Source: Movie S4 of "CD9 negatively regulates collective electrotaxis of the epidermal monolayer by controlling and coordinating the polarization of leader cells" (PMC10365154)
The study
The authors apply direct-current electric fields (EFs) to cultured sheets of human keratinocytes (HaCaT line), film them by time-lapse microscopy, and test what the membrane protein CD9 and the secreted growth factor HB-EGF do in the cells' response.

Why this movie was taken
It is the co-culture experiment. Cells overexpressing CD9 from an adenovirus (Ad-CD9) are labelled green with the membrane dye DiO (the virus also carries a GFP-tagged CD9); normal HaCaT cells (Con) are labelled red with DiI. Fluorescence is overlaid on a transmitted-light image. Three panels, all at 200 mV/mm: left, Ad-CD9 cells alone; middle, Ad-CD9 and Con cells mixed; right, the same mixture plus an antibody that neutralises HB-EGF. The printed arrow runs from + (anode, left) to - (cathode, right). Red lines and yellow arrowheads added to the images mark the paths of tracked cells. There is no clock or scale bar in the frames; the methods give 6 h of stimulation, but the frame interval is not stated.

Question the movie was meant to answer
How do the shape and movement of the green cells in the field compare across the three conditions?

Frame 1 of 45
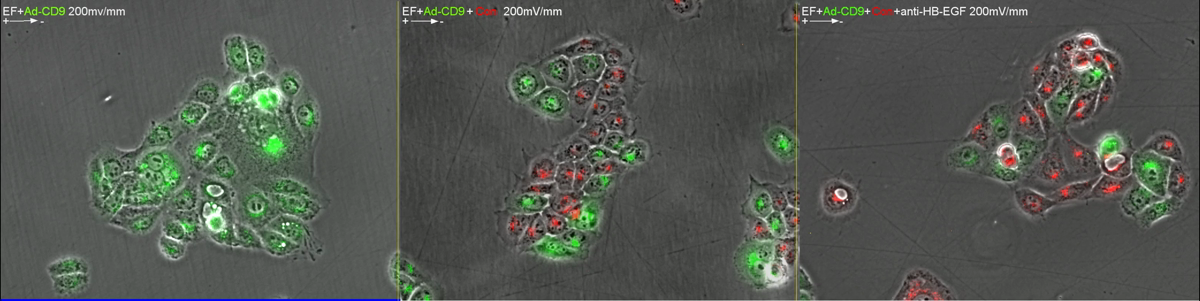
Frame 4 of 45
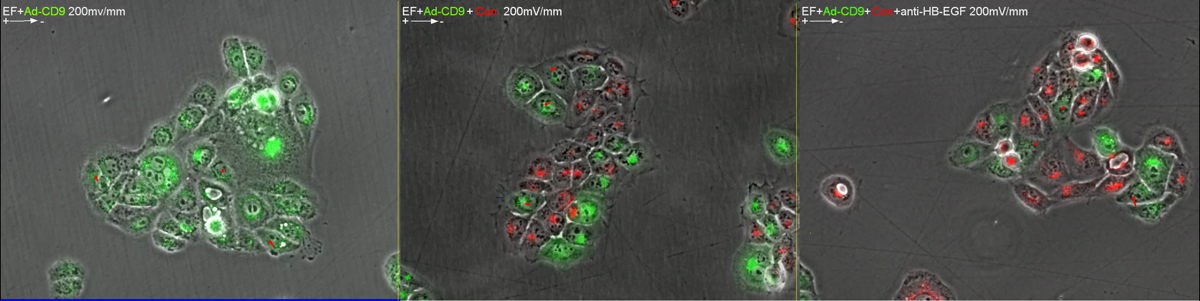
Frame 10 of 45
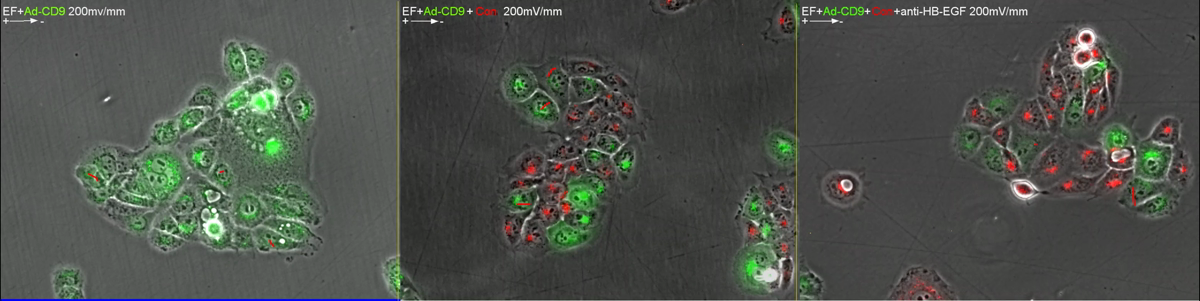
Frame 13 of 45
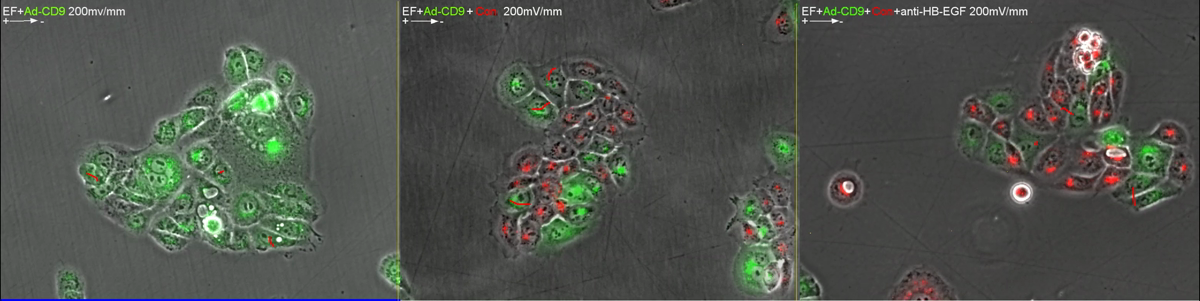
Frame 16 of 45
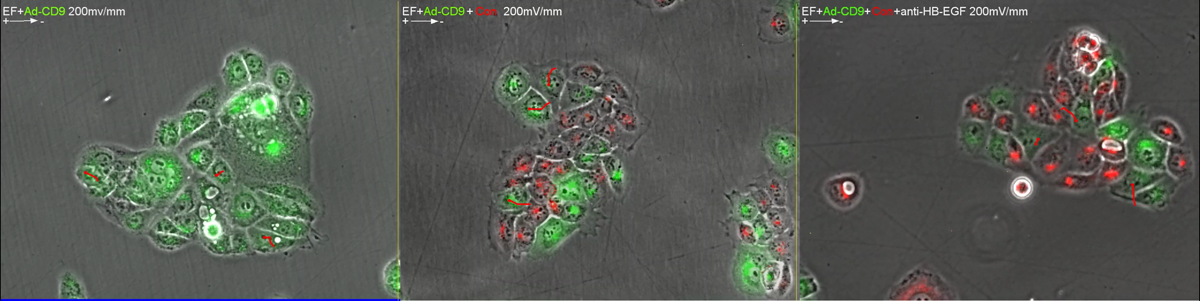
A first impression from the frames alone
Neutralising HB-EGF may uncover a weak cathodal drift, not only abolish anodal travel. Seen: the anode-facing edge withdraws by roughly a cell width or less toward the cathode, all three tracks end cathodal of their starts, and the separate Con cell also shifts about half a cell toward the cathode. A spread Con cell lower in the same field hardly moves, so whole-stage drift is unlikely to explain it all. Known: HaCaT cells are reported to go either way in fields (PMC7163358 cathodal, PMC7753989 anodal in sheets). Inference: a cathodal pathway could be masked by an HB-EGF-dependent anodal one, so the antibody would change the sign of the response and not only its strength. Cluster contraction or random wandering remains possible.

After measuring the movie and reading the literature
Antibody-treated skin-cell island shifts; reversal not shown
In the one filmed island of skin cells treated with an HB-EGF-blocking antibody, 19 of 23 cells shifted a little towards the negative pole, but one of two islands filmed with no field moved about as far and the paper's pooled tracks still lean to the positive pole, so the clip does not show a reversed response.

The tests that would decide this question (antibody without a field, control IgG, reversed polarity, repeat islands) are absent from the movies. What follows separates what is seen from what is inferred.

Seen: in the single antibody-treated island, 19 of 23 hand-read cells ended more than 2 px cathodal of their start, 2 stayed within 2 px and 2 moved 2.3 px anodally, within reading error. Optical flow gives +13 px, about a third of a cell width, after subtracting a +2.3 px substrate drift. The anode-facing edge withdrew by about 16 px. The one isolated normal cell moved +9 px in bursts. Of the authors' three tracks, one is clearly cathodal and two barely so. The same flow finds the expected anodal travel, -40 px, in the mixture without antibody. The observation therefore stands.

The proposed meaning does not follow. One of two no-field islands, in Movie S1, moved -13.2 px at 0.6 scale with coherence 0.65, against 0.58 for the antibody panel; the other, in S2, moved only +2.4 px. So a shift of this size can occur without a field, although two islands say little about how often, and the scales are only roughly comparable. Coupled neighbours make 23 cells close to one sample. The largest displacements fill an inner notch. A spread normal cell in the same field showed no cathodal shift (-0.5 px). Islands of CD9-overexpressing cells in a field went cathodal in 0 of 2 cases.

The paper's pooled data weigh most. Figure 6a prints this field with its tracks. Figure 6b gives the antibody group a median directedness near -0.57 and an upper quartile near zero, where -1 is anode. Trajectory plot S5c, for this same group, could not be viewed.

In the nearest earlier paper, PMC7753989, blocking the EGF receptor or silencing ADAM17 in HaCaT sheets brought directedness to -0.08 and -0.13: abolished, not reversed.

Against my reading: the cathode-side third also shifted +9 px, so contraction alone fails; the isolated cell went the same way; the no-field data lean anodal, so this island moved against the baseline; and single HaCaT cells have been reported to go to the cathode.

I judge loss of guidance with undirected movement of one island about 85% likely, and an uncovered cathodal response about 5 to 6%. Both are inferences; the cause of the shift is untested. Nothing supported is new beyond the displacement of one island that the paper already prints.

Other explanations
1. HB-EGF block uncovers a weak cathodal pathway. About 6%. For: 19 of 23 cells in 1 island cathodal and 1 isolated cell +9 px; single HaCaT cells reported cathodal (PMC7163358). Against: Figure 6b median near -0.57; 0 of 2 Ad-CD9 islands cathodal; spread cell -0.5 px; no reversal with AG1478 or siADAM17. 
2. Pure contraction or notch closing as the sole cause. About 4%. For: anode edge retreats, notch fills. Against: cathode-side third moves +9.2 px and outline area goes 26,100 to 28,900 px (area affected by the border and by daughters). 
3. Drag by medium flow or electro-osmosis. About 4%, no direct test. For: the isolated cell is compact. Against: it moves in bursts with back-steps and the spread cell does not follow. 
4. Stage drift as the whole cause. About 1%. Only +2.3 px, subtracted.

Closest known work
Nearest opened: PMC7753989. Same cell line and same axis; sheets go to the anode; AG1478 -0.88 to -0.08; siADAM17 -0.13, restored to -0.80 by HB-EGF. Differs: receptor or sheddase block, no neutralising antibody. Abolition, no reversal. Nothing supported is left as new beyond one island's displacement. 
PMC10365154 (source, opened in passages and figures): same clip; reports loss of directed migration; pooled values lean anodal. 
PMC7163358 (opened in passages): single HaCaT cells at 200 mV/mm go to the cathode; CD9 overexpression lowers directedness by 26%. No HB-EGF block. 
PMC11763975 (opened in passages): HaCaT go to the anode at 100 mV/mm; AG1478 lowers directedness; no reversal in the passages read. 
PMC9027426 (opened in passages): glioblastoma; afatinib reduced anodal distance to 36%, no reversal. 
PMC3397927 (opening of abstract only): HeLa cells and switching between field directions through PP1/NIPP1.

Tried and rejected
Stage drift as the cause: measured, too small. Pure contraction alone: cathode-side third also shifts cathodally. The flow method missing anodal motion: it finds -40.5 px in the middle panel. Background flow in the field-on panels of S1 and S2 was not used for drift because fast cells contaminate it. In the no-field panels drift came from the median background flow only, not from fixed marks, and cell size was not measured there, so the cross-movie comparison is approximate. First drift attempt failed on a software argument. Figure S5 could not be viewed. No significance test was made: one island is one sample.

